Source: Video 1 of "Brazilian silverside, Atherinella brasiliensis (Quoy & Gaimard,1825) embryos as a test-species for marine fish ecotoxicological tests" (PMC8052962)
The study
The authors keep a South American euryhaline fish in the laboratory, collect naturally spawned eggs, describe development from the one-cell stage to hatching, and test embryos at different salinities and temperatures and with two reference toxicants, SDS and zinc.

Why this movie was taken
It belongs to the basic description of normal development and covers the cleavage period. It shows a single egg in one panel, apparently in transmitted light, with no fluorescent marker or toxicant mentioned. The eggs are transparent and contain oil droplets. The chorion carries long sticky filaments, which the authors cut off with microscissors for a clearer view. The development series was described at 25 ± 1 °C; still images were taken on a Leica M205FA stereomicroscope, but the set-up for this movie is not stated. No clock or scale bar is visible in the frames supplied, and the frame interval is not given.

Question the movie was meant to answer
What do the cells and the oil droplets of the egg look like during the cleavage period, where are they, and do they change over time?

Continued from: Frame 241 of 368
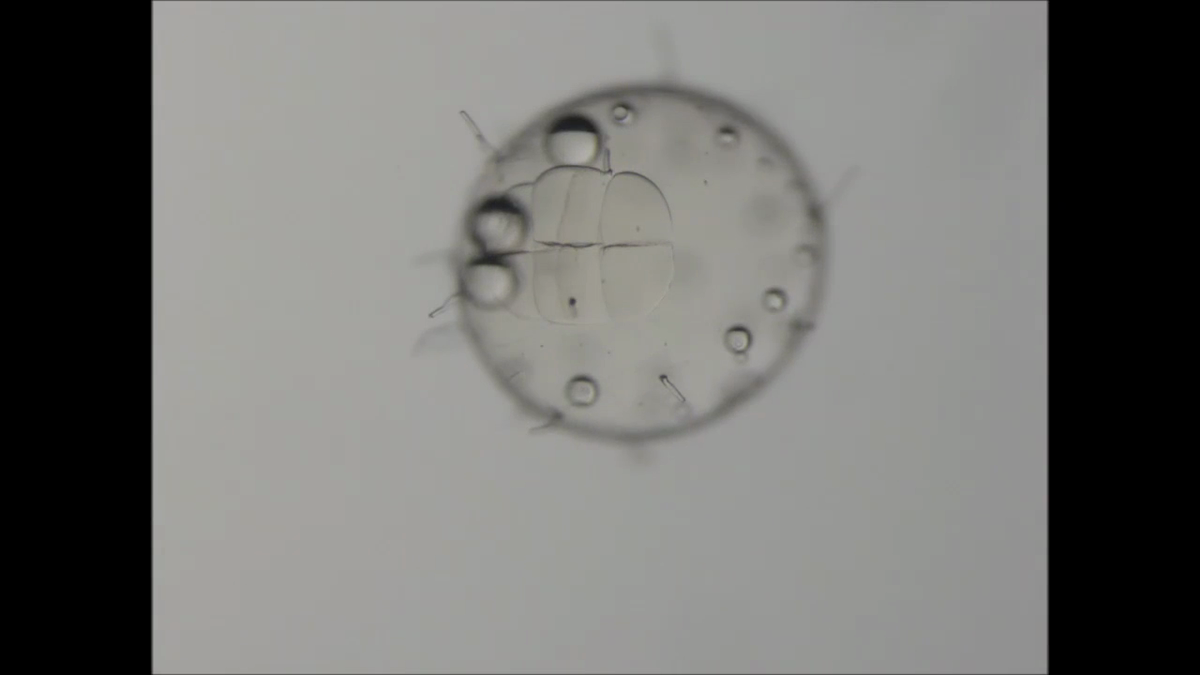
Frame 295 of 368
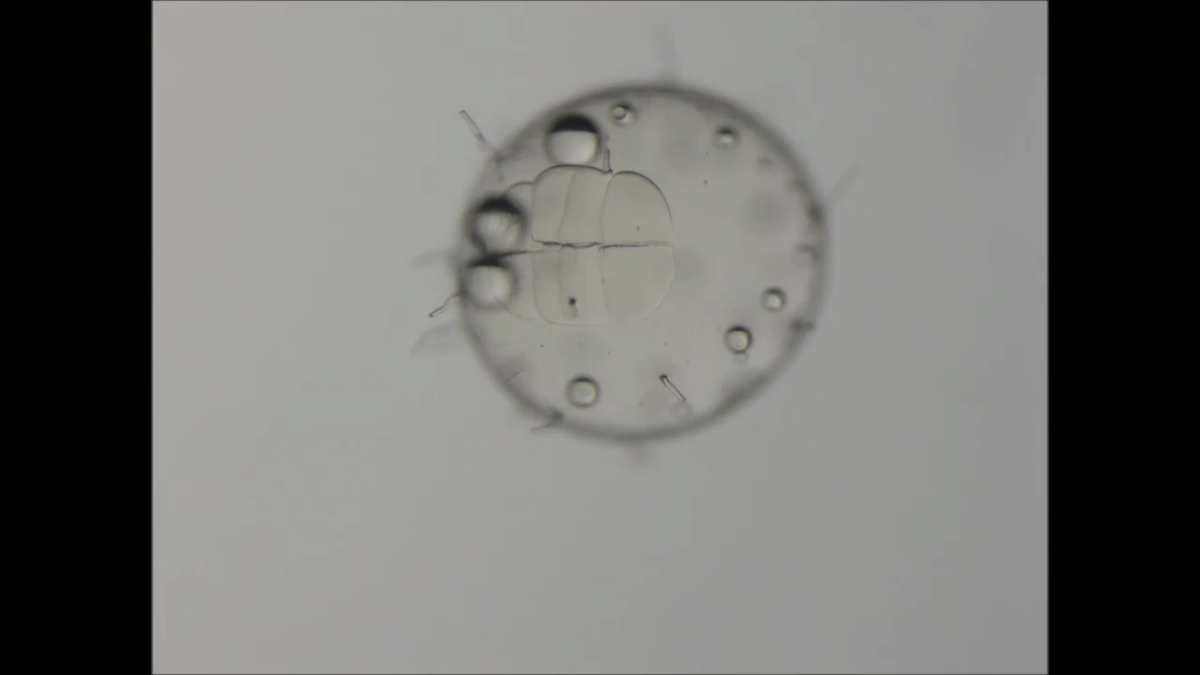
The embryo holds at its eight-cell stage, and its blastomeres keep rounding where they meet. No new furrow appears. The clearest change is in the upper half beside the oil droplets: the inner furrow, which met the main furrow abruptly, now curves into it, giving the neighbouring blastomere a rounded inner corner. Cortical tension in the separated daughters probably draws such corners back, as adhesion between early blastomeres is typically weak. The outer furrow and the older cross-boundary keep their courses, so the reshaping is local.

Where the middle cells of the two rows face each other, the main furrow begins to show two lines instead of one, as if the upper and lower membranes are starting to part there.

The innermost lower cell shows a slightly clearer arc below its droplet, which further supports two rows of four, though part of it remains hidden. The embryo may be between cytokineses, but no nuclei or spindles are visible to confirm it.

The large oil droplets remain separate and drift only slightly, so this reshaping leaves the lipid reserves essentially undisturbed.

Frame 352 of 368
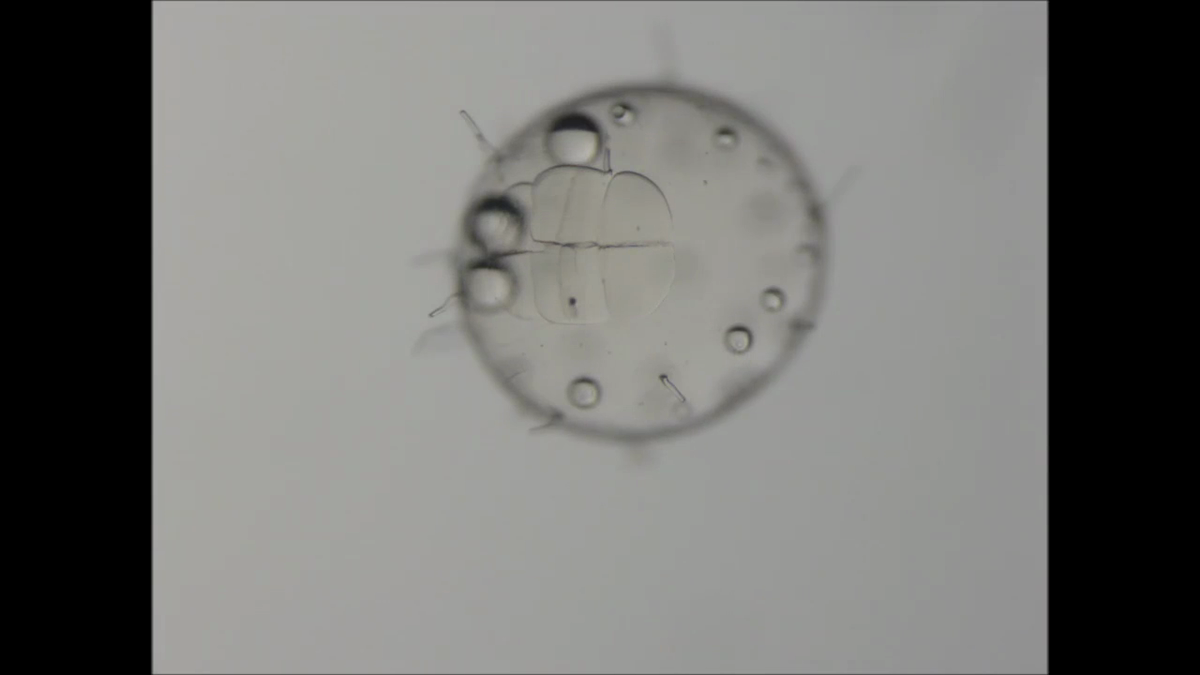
An oil droplet fuses in this interval. A small pale sphere, probably oil, has sat against one of the rim droplets on the far side of the egg from the adjoining pair, at about half its width. Near frame 335 it vanishes within about two frames, and its larger neighbour jerks toward that spot by about 5% of its own diameter, then settles back over the next few frames. Slipping behind the neighbour would not give this recoil, so the thin layer between them probably broke and interfacial tension pulled them into one sphere. The gain in size is too small to measure firmly.

The embryo stays at its eight-cell stage without starting a new furrow. Where the middle cells of the two rows meet, the main furrow opens into a narrow lens, with two thin lines in place of one, while its stretch beside the adjoining droplets becomes a single smoother line. The apposed membranes are probably parting in one place and pulling taut in the other as the cells round. The fine line beside the older cross-boundary lengthens in the lower half, and the upper cross-boundary keeps its course. The cells may be preparing their next mitosis, but no nuclei or spindles can be seen.

The lower adjoining droplet edges slightly farther from its neighbour while the nearby filament stub stays put. This supports slight movement inside the egg, by cell pressure or slow flow. None of the droplets shows a clear migration toward the vegetal pole.

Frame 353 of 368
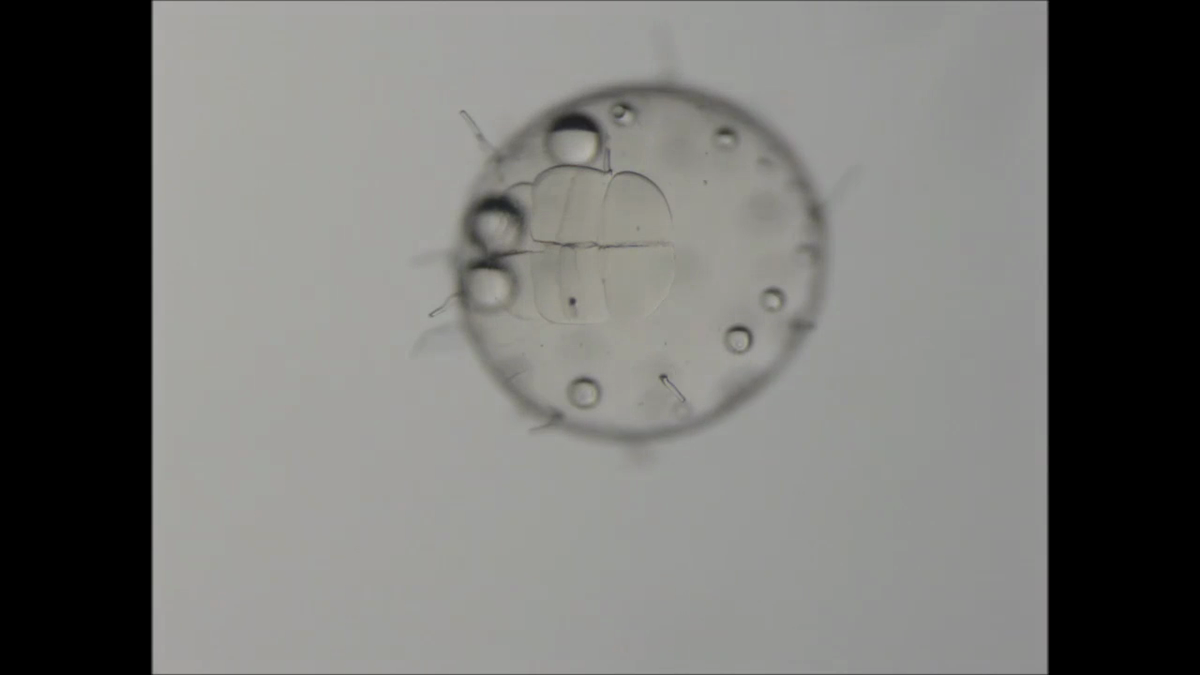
The embryo does not visibly change over this single frame. The blastomeres keep the same outlines, the narrow opening in the main furrow stays as it was, and no new furrow appears. The whole field dims slightly, but cells and background dim together, so this says nothing about the embryo. One frame is too short a step, against the slow remodelling described so far, to show whether the cells are still settling or already preparing their next mitosis.

The eight-cell reading therefore stands, with the innermost pair still partly covered by oil droplets. The shapes are probably held by cortical tension and contact between neighbours, which one step cannot test.

The lower adjoining droplet, its neighbour and the nearby filament stub all hold their positions, so this step adds no evidence for flow inside the egg, and no further droplets merge.

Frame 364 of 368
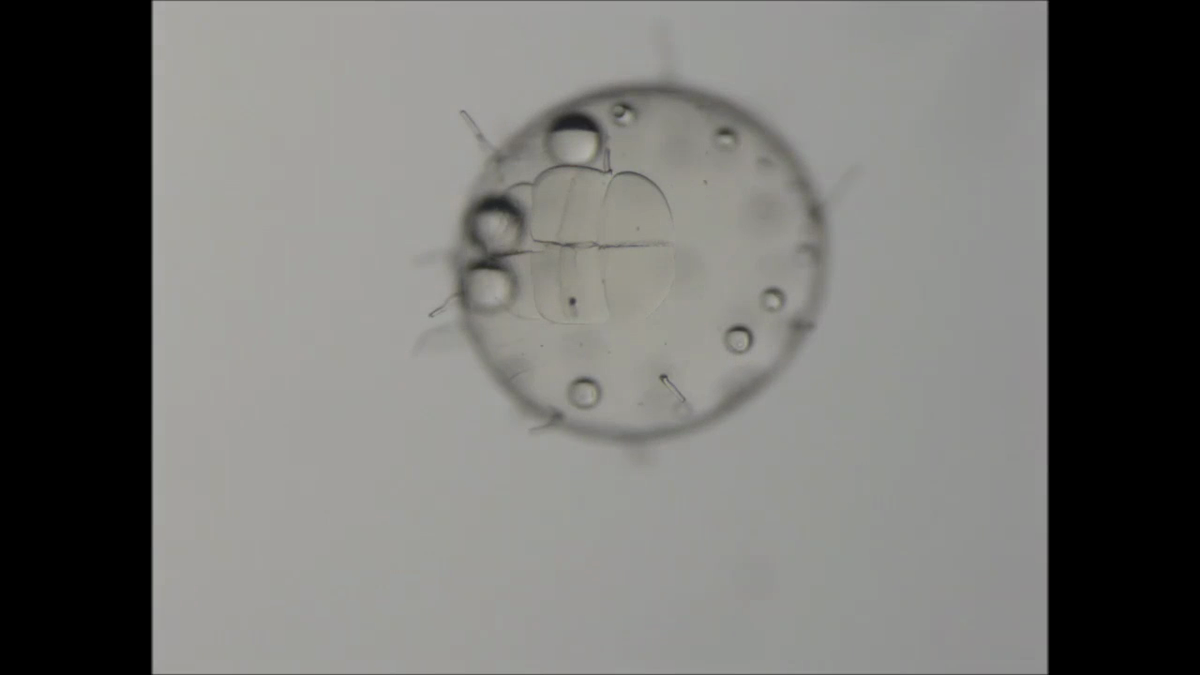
The embryo stays at its eight-cell stage, with no new furrow and no measurable change in blastomere outline. The upper inner cell keeps its rounded corner, the older cross-boundary keeps its course, and the narrow opening in the main furrow between the middle cells persists. The two rows of four therefore look mechanically settled, probably through balanced cortical tension and contact between neighbours.

The blastomeres may be in interphase or assembling spindles for the next division; unlabelled cytoplasm shows neither.

The two adjoining oil droplets and the smaller peripheral ones hold their places over these few frames, and the rim droplet that took in its small neighbour remains a single sphere. With the movie almost over, one round of cleavage has repartitioned the cap. Over the same time the adjoining pair has parted by about 30% of a droplet width, several rim droplets have drifted by smaller distances in different directions, and one small fusion has occurred. The droplets do not move together toward the vegetal pole, so any such migration must be slower than this or occur at another stage.

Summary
The silverside egg divides only its cytoplasmic cap, leaving the yolk and oil outside the cells. From frame 1 to about 90 the cap holds four blastomeres, bounded by a main furrow and a fainter cross-boundary. Between 90 and 138 the margin dips on both sides of that cross-boundary, and by about 150 a new furrow can be traced on each side of it. The furrows deepen together until about 200. By 241 each daughter shows a rounded free edge, giving two rows of four. Later the main furrow parts slightly between the middle cells (295–352). No second cleavage begins.

In other fish, spindles position such furrows and actomyosin draws them in; neither is visible here. The adjoining oil droplets move apart by about 30% of a droplet width, fastest as the margin first dips. Near frame 335 a small droplet fuses with a larger one at the rim. Real durations are unknown; medaka cycles last about 30 min at 24–25 °C (PMC10834446), so this movie probably covers a comparable or shorter time.

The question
The movie answers partly. The blastomeres are clear, thin-edged cells at the animal pole, seen from above or obliquely. They change from four (frame 1) to eight (frames 241, 295, 364) and become rounded. Droplets partly hide the innermost pair, but both show an edge, so eight is well supported.

The oil droplets are refractile spheres of unequal size. Three large ones lie beside the cap, and smaller ones lie around the periphery. They do change: the adjoining pair separates (compare frames 1, 138 and 364), several rim droplets drift in different directions, and one pair merges. Medaka droplets reach the vegetal pole before the first mitosis (PMC10834446); here they remain scattered at eight cells. The movie covers only about one cleavage, so it cannot describe the whole period or exclude later migration.

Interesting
One small droplet fuses with a neighbour about twice its width, and the neighbour recoils (frames 334–340). I am fairly sure of the fusion. In the paper's other movie, a different egg at 75–80% epiboly holds one droplet about 22% of the egg's width amid many small ones, against about 16% for the largest here. Fusion may therefore continue, although eggs may simply differ. Counting and sizing droplets in the same eggs through epiboly would test this.

The adjoining droplets separate while the nearby filament stub stays almost fixed, and they do so fastest as cleavage starts. The innermost blastomeres may push them, or cytoplasmic flow or buoyancy may carry them. I am sure of the movement, unsure of its cause. Tracking droplets and tracer particles in side view, with cleavage blocked by an actin inhibitor, would separate these.

The outermost upper daughter looks about 1.6 times as wide as its inner sister (frames 181–364). In medaka, inner blastomeres at the eight-cell stage are also smaller than outer ones (PMC10834446), so the difference may be real, but an oblique view of a curved cap could exaggerate it. Membrane dye and three-dimensional imaging would give cell volumes.

